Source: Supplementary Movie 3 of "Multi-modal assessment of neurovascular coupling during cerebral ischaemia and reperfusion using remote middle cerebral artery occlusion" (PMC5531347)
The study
In anaesthetised, ventilated male Wistar rats held in a stereotaxic frame, the authors occlude and reopen the middle cerebral artery with a filament moved from a distance, and measure blood flow, tissue oxygen and neuronal activity before, during and after.

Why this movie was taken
To show the stimulation method, cited for the period before artery occlusion. Two craniotomies (about 4 x 4 mm) expose the somatosensory cortex of each hemisphere. The right craniotomy in the movie is the rat's left cortex, which holds the stimulating electrode; the left one is the rat's right cortex, the side of the planned occlusion. Imaging is laser speckle contrast, a label-free measure of surface blood flow; the grey scale is not explained, but brighter probably means more flow. Three stimulations are given (15 s each, 10 Hz, 0.2 ms pulses, 2 mA, 2 min inter-stimulation interval). Playback is sped up 25x; no clock is shown. Axis numbers have no stated unit, probably pixels.

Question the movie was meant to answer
Does electrical stimulation of one cortex change surface blood flow in either hemisphere, and if so where and when?

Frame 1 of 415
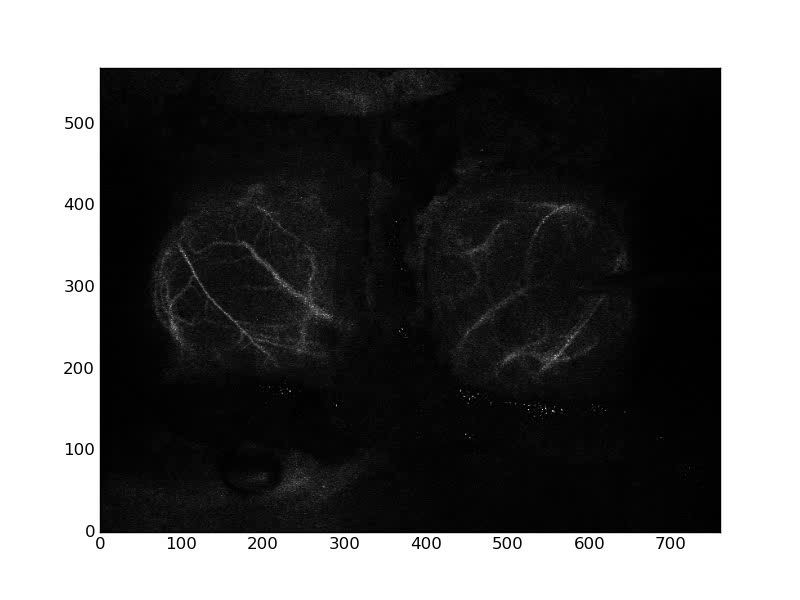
The two somatosensory cortices are perfused through a network of pial vessels. Blood moving in the larger branches blurs the laser speckle most, so they stand out in both windows, while the tissue between them, fed by capillaries too fine to resolve, gives a weaker, diffuse signal. Speckle contrast alone does not separate arteries from veins. The electrode probably accounts for the dark shaft entering the rat's left cortex from its lateral edge.

In other work, active cortical neurons and interneurons, with astrocytes contributing, release dilators such as nitric oxide, prostaglandins and potassium. Arteriolar smooth muscle relaxes, and flow rises within a second or two. Current pulses should excite neurons and axons around the electrode directly. Callosal pyramidal cells could then carry spikes across the corpus callosum and release glutamate in the matching opposite cortex, where any flow increase would reflect synaptic activation rather than direct current. The experiment tests whether and where this happens while the middle cerebral artery is still open.

The system is probably at rest now. Both cortices are perfused, with continuous flow along their main branches and no bright focus around the electrode or in the opposite cortex. One frame cannot show a response, so this serves as the baseline; brightness differences between windows may partly reflect illumination.

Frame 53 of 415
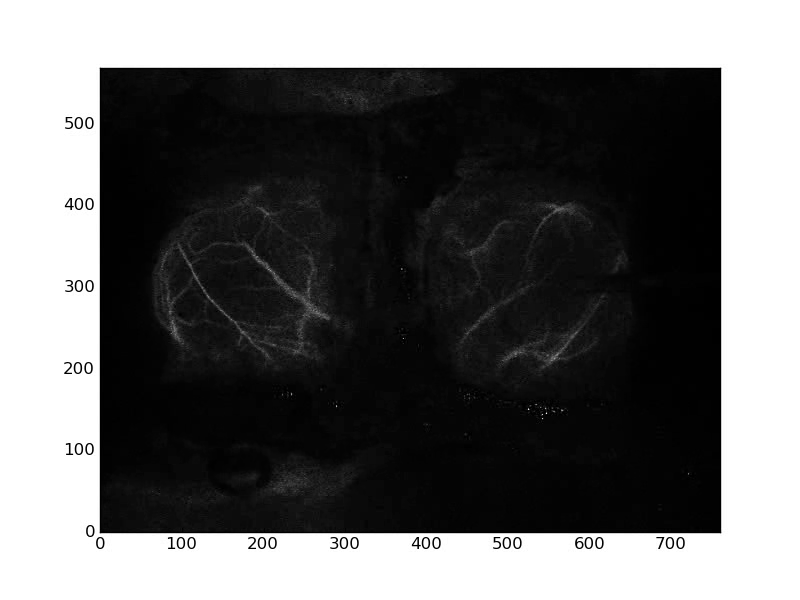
Both cortices still appear to be at rest, with no sign of a stimulation response. The same pial branches keep carrying flow along unchanged paths, and neither the tissue around the electrode nor the matching area of the opposite cortex brightens in a sustained way. The larger branches of the opposite cortex creep up by a little under a tenth, but tissue outside the windows creeps up too while the cortex between branches stays level, so drift in the recording is likelier than dilation. Some fine branches look cleaner than at the start, but this goes with less grain across the field, so it is probably better speckle sampling rather than newly opened vessels.

A steady baseline is expected if arteriolar tone is holding supply close to resting demand. In anaesthetised, ventilated animals, stable carbon dioxide and blood pressure, together with autoregulation, normally help maintain it. The likeliest reading is that stimulation has not begun, though with no clock or stimulus marker, a pulse train too weak to change visible flow cannot be excluded.

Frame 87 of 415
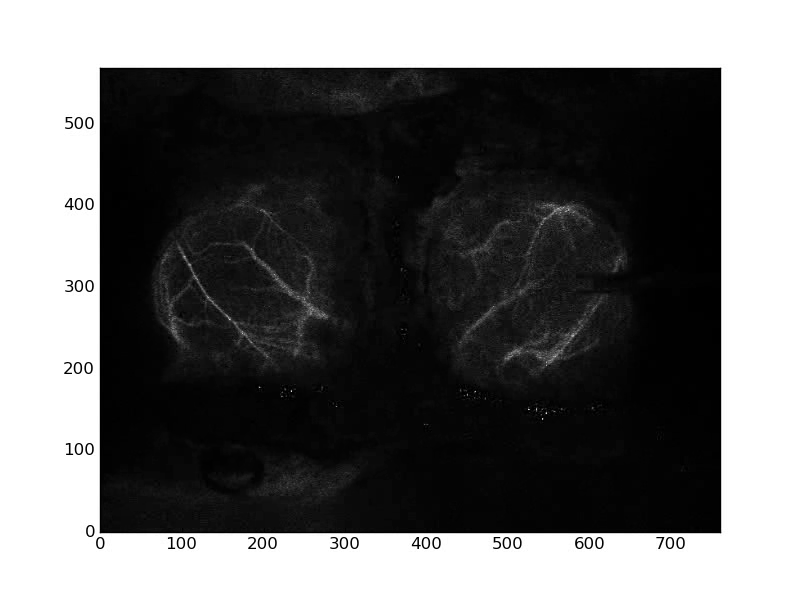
Both cortices now begin to receive more blood, the stimulated left cortex first and most strongly. Its flow signal stays near baseline for most of the interval, then rises in the last two frames, by about 40% and then 75% in the tissue near the electrode, with a smaller rise reaching the midline side of the window. The rise in tissue as well as branches suggests that downstream microvascular perfusion is increasing too.

The likely cause is the current pulses driving neurons and axons around the electrode, so that dilator signals relax arterioles. The wide spread could reflect horizontal axons recruiting neighbouring cortex, current spread, or dilation conducted along vessel walls.

The opposite cortex follows within about a frame: the tissue between its two large oblique branches is barely raised in the first of these frames and nearly 30% up in the second. The gain is concentrated there rather than across the whole window, which suits callosal activation of matching cortex better than a systemic pressure surge. Two frames cannot exclude movement blur, so a sustained rise would strengthen the flow reading.

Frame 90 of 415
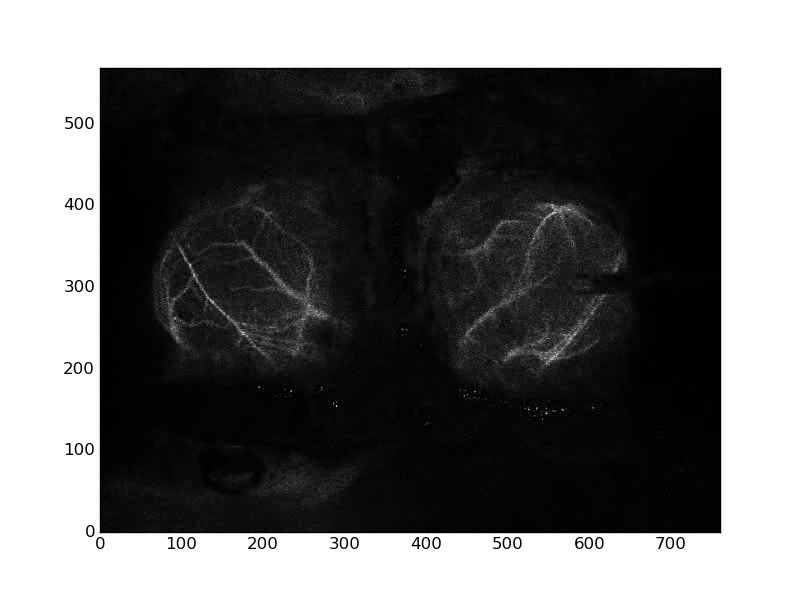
Both hemispheres are building a hyperaemic response. In the stimulated left cortex, flow signal near the electrode climbs over successive frames to more than double its resting level, with smaller gains in the branches and tissue toward the midline. In the opposite cortex, tissue between the two large oblique branches reaches roughly 70% above rest, and the branches beside it rise by about half as the branches nearer the midline gain about a quarter. Vessels keep their positions and outlines, so a flow increase is likelier than a twitch.

A ramp is expected if dilators accumulate and arteriolar smooth muscle relaxes progressively, lowering resistance so that surface branches and microvessels both carry more blood. If playback is about 25 frames per second, each frame spans roughly a second, so a build-up over several seconds fits neurovascular coupling in other work.

The opposite rise is a local patch, roughly mirroring the electrode. Pulses in the left cortex should not reach it directly, so callosal axons exciting local neurons there are the likeliest cause. Transcallosal potentials have been recorded this way in anaesthetised rats (PMC9539969), but the movie records no spikes.

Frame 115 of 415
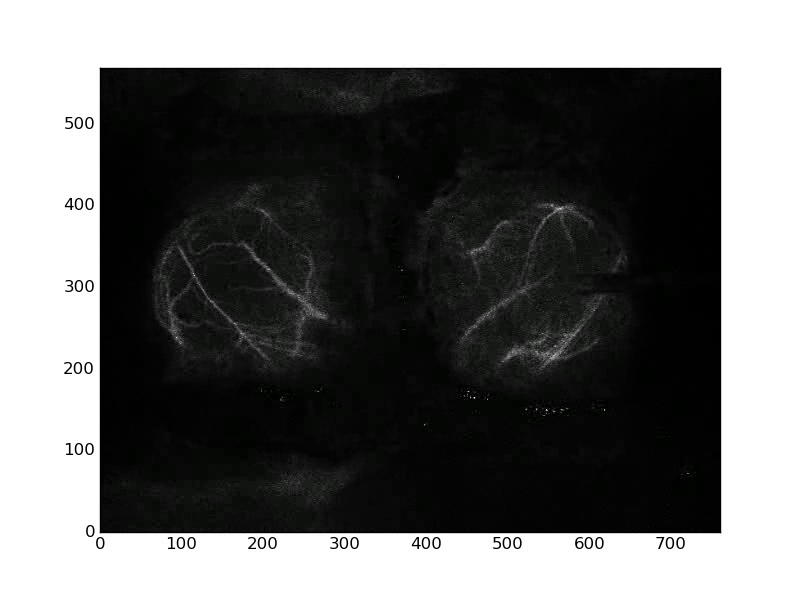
Both hyperaemic responses reach their peak and then fall, but at different speeds. In the stimulated left cortex, tissue near the electrode keeps climbing until it carries about three times its resting signal, around 15 frames after onset, then fades gradually along unchanged vessel paths. It is still well above rest at the end.

The opposite cortex holds a plateau, close to double the resting signal between its two large oblique branches, then loses about half of that gain within two or three frames and declines more slowly. This sharp turn, 15 frames after onset, probably marks the end of the 15 s train and supports about a second per frame. Callosal drive should stop with the pulses, so dilator release there would fall quickly.

The stimulated side outlasts it, probably because directly driven tissue holds a larger load of dilators or keeps firing for a while, with arteriolar smooth muscle regaining tone as these clear. A pressure surge would not produce two patches with separate time courses, and the opposite window's margin changes little. Late in the fall, one isolated frame brightens the opposite window and tissue outside it together, which is movement or recording noise rather than flow.

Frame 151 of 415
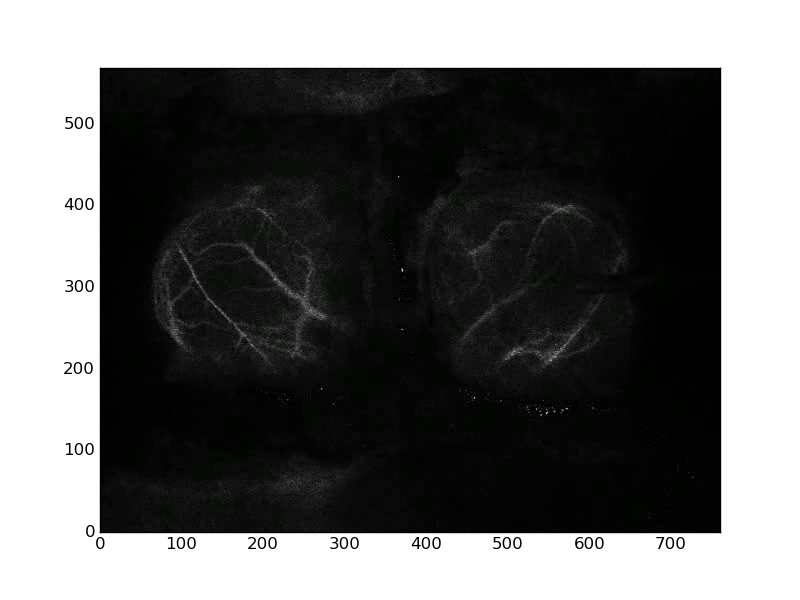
The stimulated left cortex completes the slow tail of its first hyperaemic response. Flow signal in its pial branches and intervening tissue keeps falling, mostly early in the interval, then levels off about 50 to 55 s after onset, at about a second per frame. Recovery therefore extends roughly 25 s beyond the likely end of the train in the tissue and somewhat longer in the branches.

Such a tail probably reflects lingering dilators being cleared and arteriolar smooth muscle gradually regaining tone, though residual neuronal activity could contribute.

The opposite cortex, already most of the way down, loses the last of its gain early in the interval. Its responding tissue then settles several percent below its starting level, more than the small shift seen in tissue outside the windows. A mild post-stimulus undershoot would look like this, but drift cannot be excluded. No second response has begun, as expected within the 2 min rest.

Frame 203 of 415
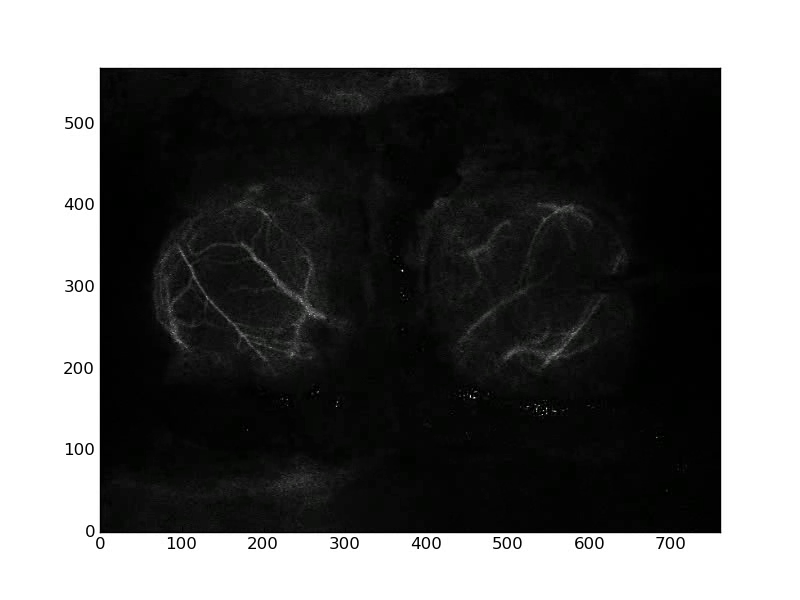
Both cortices are at rest between stimulations, with no visible flow response. On the stimulated left side, the pial branches keep the low level reached after the first hyperaemia, and the opposite cortex keeps flow along the same paths. Some fine branches look crisper at the end, but without a sustained rise in tissue signal, so this is probably image quality rather than newly perfused vessels.

The tissue that responded makes a small correction on both sides. Near the electrode the signal dips by up to about 8% and drifts back close to its starting level, and the opposite patch, slightly low at the start, also returns. That would suit a mild post-stimulus undershoot, with arteriolar tone briefly overshooting before it settles, but the change is small enough that recording drift could contribute.

At about a second per frame, the first response began nearly two minutes ago, so the quiet fits the 2 min rest. The next train should come soon and test whether the response repeats.

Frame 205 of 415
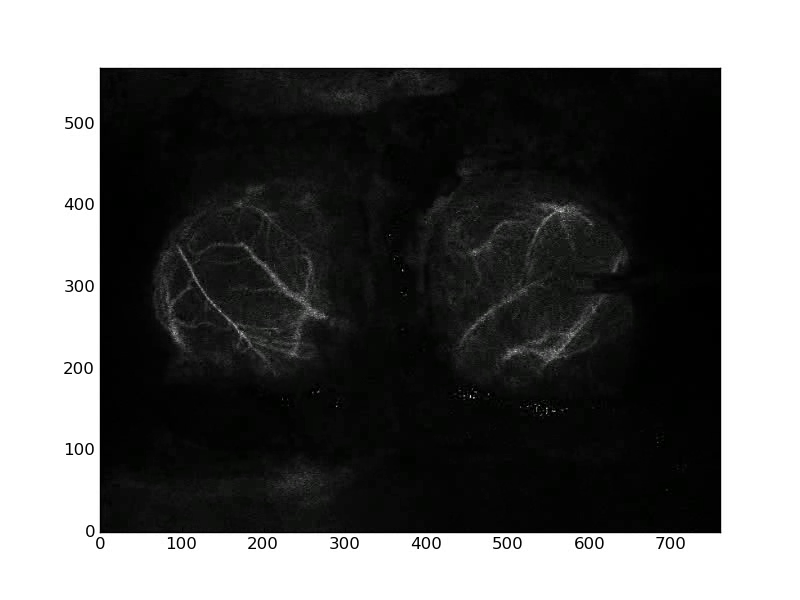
Both cortices are starting a second hyperaemic response. In the stimulated left cortex, flow signal steps up over two successive frames, by about 40% and then 75% in the tissue near the electrode, so the shaft stands out against better-perfused cortex. Branches and tissue toward the midline gain less but start in the same frame. At about a second per frame, any outward spread from the electrode is too fast to order, as could happen if axons recruit neighbouring cortex quickly.

The opposite cortex joins in almost at once. Tissue between its two large oblique branches rises by about a tenth in the first frame and nearly 40% in the second, in the same patch as before. The slightly smaller first step would suit callosal activation followed by the usual vascular delay, but neural conduction takes milliseconds and cannot be timed here.

This onset comes 118 frames after the first, close to the expected 2 min spacing. That regularity favours an evoked response over a spontaneous oscillation in vessel tone, and suggests that neurons and arterioles of both hemispheres remain responsive after the first train.

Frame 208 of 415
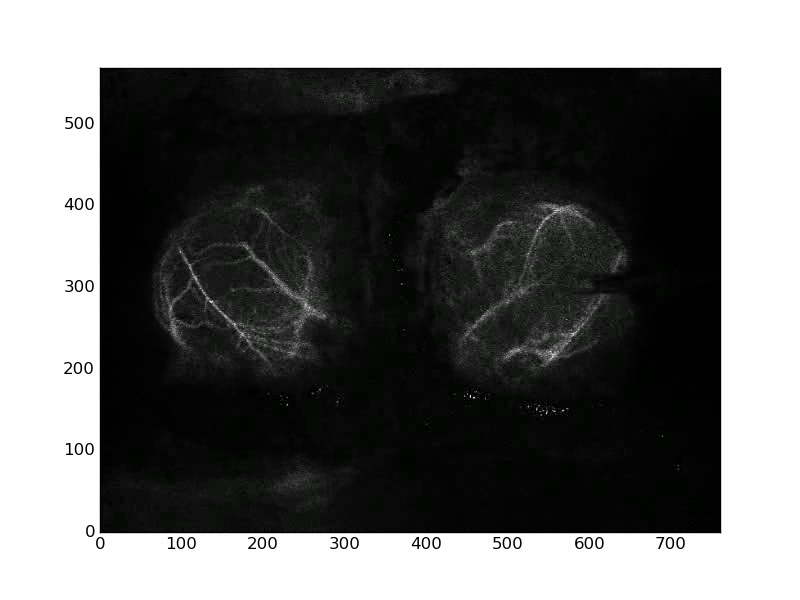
Both cortices are building their second hyperaemic response, so the step at onset was not a passing movement blur. In the stimulated left cortex, flow signal keeps rising over about three frames, probably about three seconds, to well over double its resting level near the electrode. Branches and the tissue between them rise together along unchanged paths, as expected if relaxing arterioles feed more blood into the microvessels below while dilators accumulate. The similar ramp after the first train suggests that the coupling is repeatable, with arteriolar smooth muscle able to dilate again after recovering tone.

The opposite cortex's tissue climbs too, to roughly 80% above rest between its two large oblique branches, and the nearby branches gain flow with it. The response returns to the same patch while the window's margin changes little. A systemic pressure rise should lift perfusion more evenly, so local neuronal activation, probably through the corpus callosum, explains it better.

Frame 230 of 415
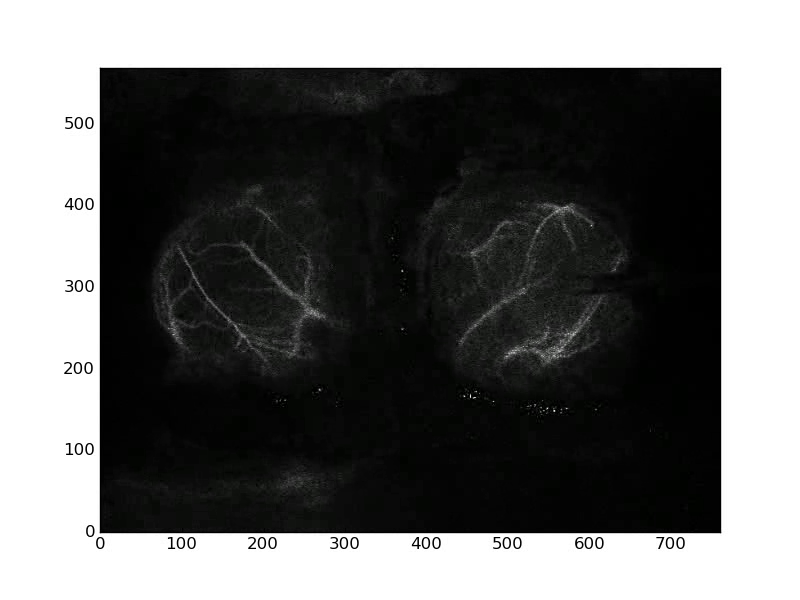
Both second hyperaemic responses pass their peak and recover, again at different speeds. In the stimulated left cortex, flow signal near the electrode climbs until about 15 frames after onset, to more than three times rest, then fades gradually along unchanged vessel paths. About half of the gain remains at the end, so arterioles there have regained only part of their tone.

In the opposite cortex, tissue between the large oblique branches holds about double its resting signal until the same moment, then drops by half within two or three frames and tails off, with about a fifth of the gain left at the end. The abrupt turn fits pulses, and with them callosal input, ending at 15 s. Dilator release should then stop promptly.

The slower fall around the electrode probably reflects the stronger direct drive: more dilator and potassium to clear, or neuronal firing that outlasts the train. Because the two sides recover with different time courses, a shared change in blood pressure cannot account for both.

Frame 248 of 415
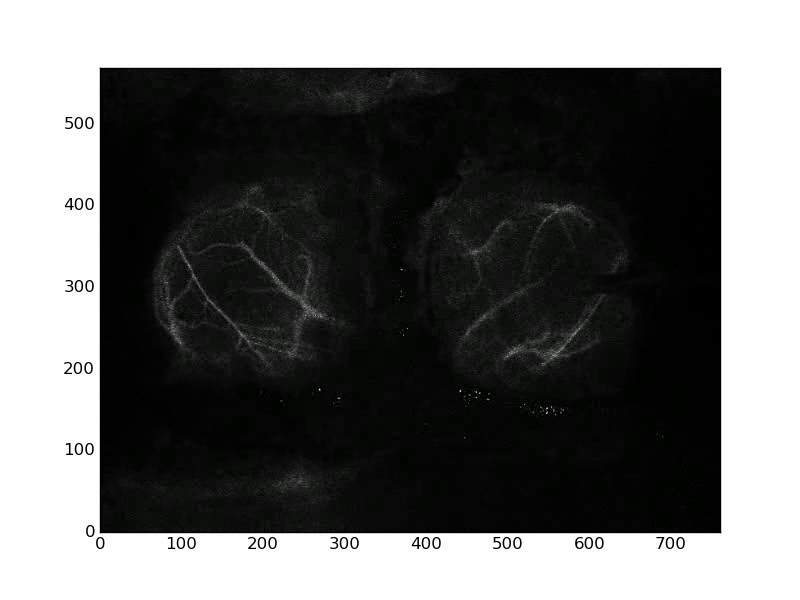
The stimulated left cortex is in the slow recovery tail of its second hyperaemic response. Flow signal in its pial branches and the tissue between them falls most over roughly the first half of the interval and more gradually afterwards. The electrode shaft loses contrast as the surrounding cortex dims, so microvascular perfusion is falling along with branch flow. Branch paths persist, and the fading of finer segments probably means slower flow rather than closed vessels.

At about a second per frame, this is some 30 s after the likely end of the train. The early-fast, late-slow shape repeats the first recovery, as expected if lingering dilators clear and arteriolar smooth muscle regains tone at a similar pace each time. Around the electrode a small gain still remains at the end.

The opposite cortex loses the last of its much smaller remaining gain early in the interval and is then level. Its recovery is therefore complete sooner, as it was after the first train, which fits a weaker, indirect activation there and argues against a general fall in blood pressure on the stimulated side.

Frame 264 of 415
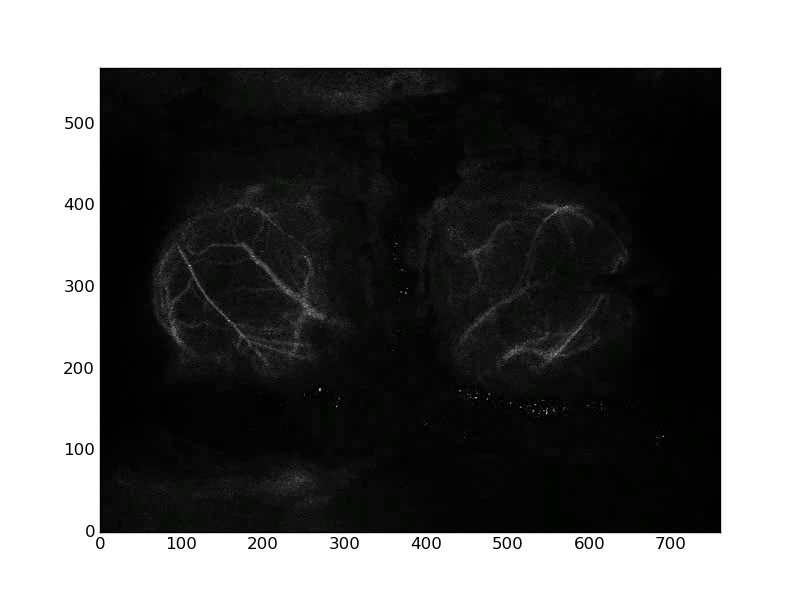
The stimulated left cortex is finishing its recovery from the second hyperaemic response and settling near rest. Its tissue signal, including around the electrode, dims only slightly further, a change barely beyond the flicker between neighbouring frames, while the pial branches keep flowing along the same paths. Arteriolar smooth muscle has therefore probably regained most of its resting tone, with few dilators left to clear.

At about a second per frame, this is roughly a minute after the second onset, about when the first response also levelled off. The similar time course suggests that one train does not greatly prolong the vascular recovery from the next, although a small residual elevation or undershoot could not be seen by eye.

The opposite cortex holds steady flow in its branches and dark intervening tissue, so there is no sign of a late callosal response. With about a minute of the expected rest remaining, quiet in both hemispheres is what the protocol predicts.

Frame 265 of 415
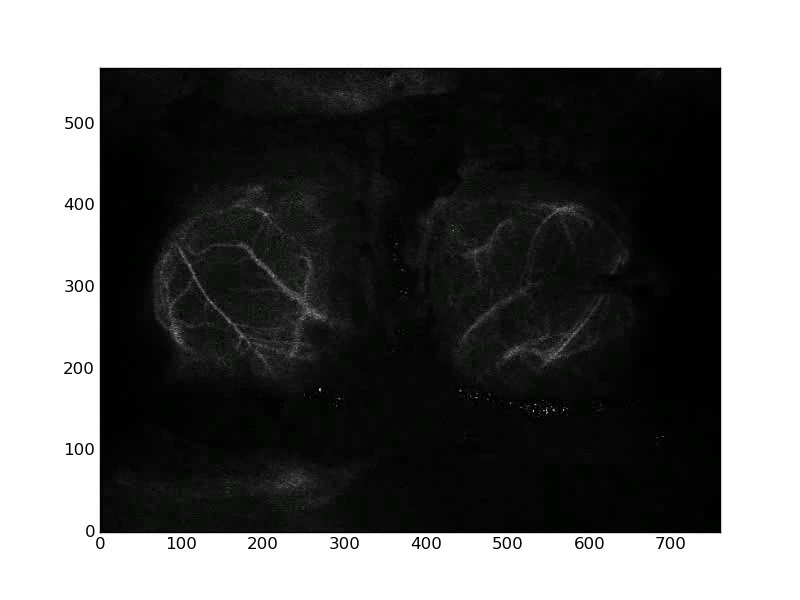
Neither cortex makes a vascular response over this single frame, probably about a second. The tissue of the unstimulated right cortex does look suddenly brighter, by nearly a fifth, and its finest side branches lose contrast against it. However, tissue outside the craniotomy on the same side brightens in the same step, and the larger branches gain less than the tissue between them. A brief movement of the animal or unsteady imaging, blurring speckle over that part of the field, explains this better than arterioles dilating: it is spread across the whole window, whereas the stimulus-linked rises were centred between the large oblique branches.

The stimulated left cortex stays near rest, with no rise around the electrode. That is consistent with arteriolar tone having largely recovered after the second train, with the third not yet begun. The change on the right should therefore not be counted as a callosal response, because the stimulated side shows no matching rise.

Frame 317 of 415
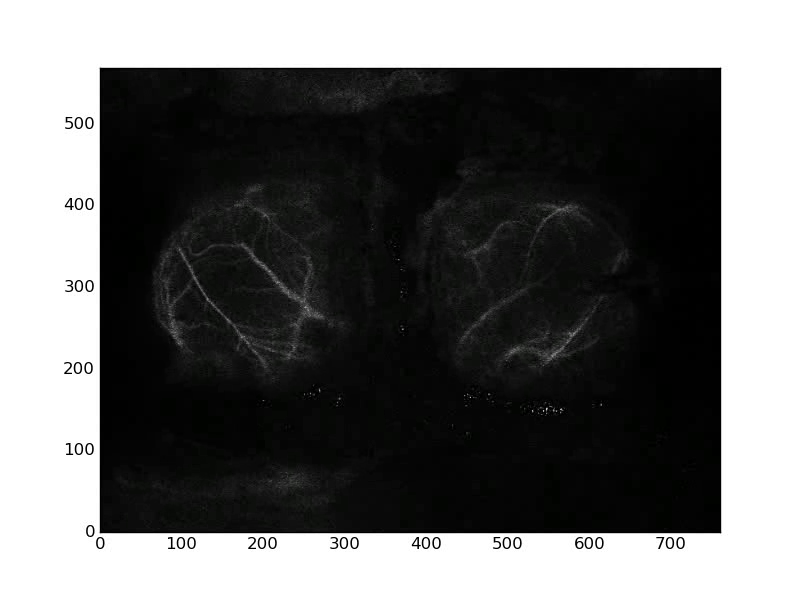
Both cortices stay at rest through the remainder of the second pause. In the stimulated left cortex, the pial branches and the tissue around the electrode hold a low signal with only a few percent of slow wander, so arteriolar tone has probably settled and supply again matches resting demand. There is no visible dilation carried over from the second train; an undershoot of a few percent could be hidden in the wander.

The opposite cortex also returns to steady flow. The sudden brightening of its whole window is gone at once, as expected for movement or noise and not for a vascular change, which needs seconds to build and fade. The patch between the large oblique branches sits slightly below its level before the first train, but tissue outside the window is lower too, so this is probably drift.

The first two onsets were 118 frames apart, so the third train should begin within the next several frames. This quiet period provides a local baseline for judging that response in both hemispheres.

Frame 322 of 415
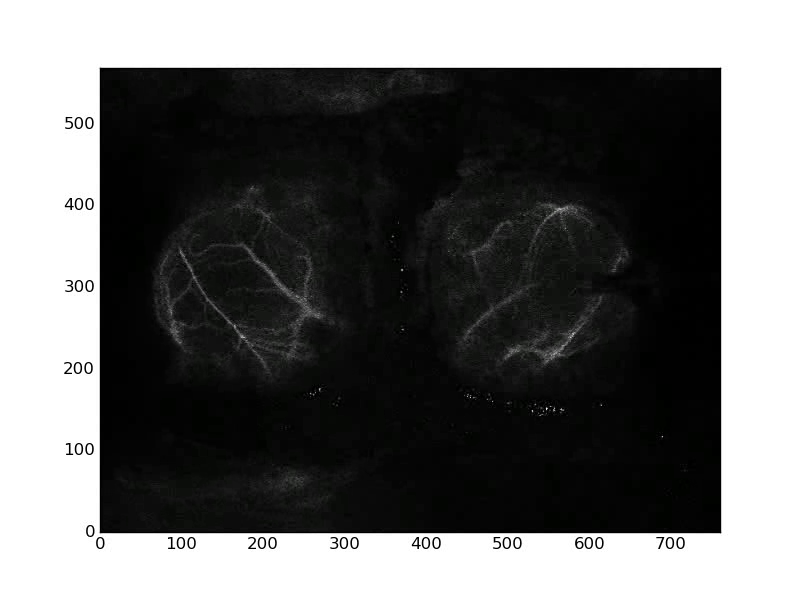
Both cortices are probably starting a third hyperaemic response. In the stimulated left cortex, flow signal stays within resting flicker for most of the interval, then steps up in the last frame by nearly half in the tissue near the electrode, whose shaft now stands out better, and by about a tenth toward the midline. A rise in branches and tissue suggests that relaxing arterioles are already feeding the microvessels below, although a single frame cannot exclude movement blur at the start of the pulses.

The timing makes a real response likely: this onset comes 118 frames after the second, matching the first gap. A spontaneous oscillation in vessel tone would be unlikely to keep that spacing, so the directly driven neurons and the arterioles they influence probably remain responsive after two trains.

The opposite cortex takes a smaller first step, roughly 15% in the tissue between its large oblique branches, while its branches hardly change yet. That patch also led at the earlier onsets, so microvascular supply close to the probably activated neurons may rise before flow in the surface branches does.

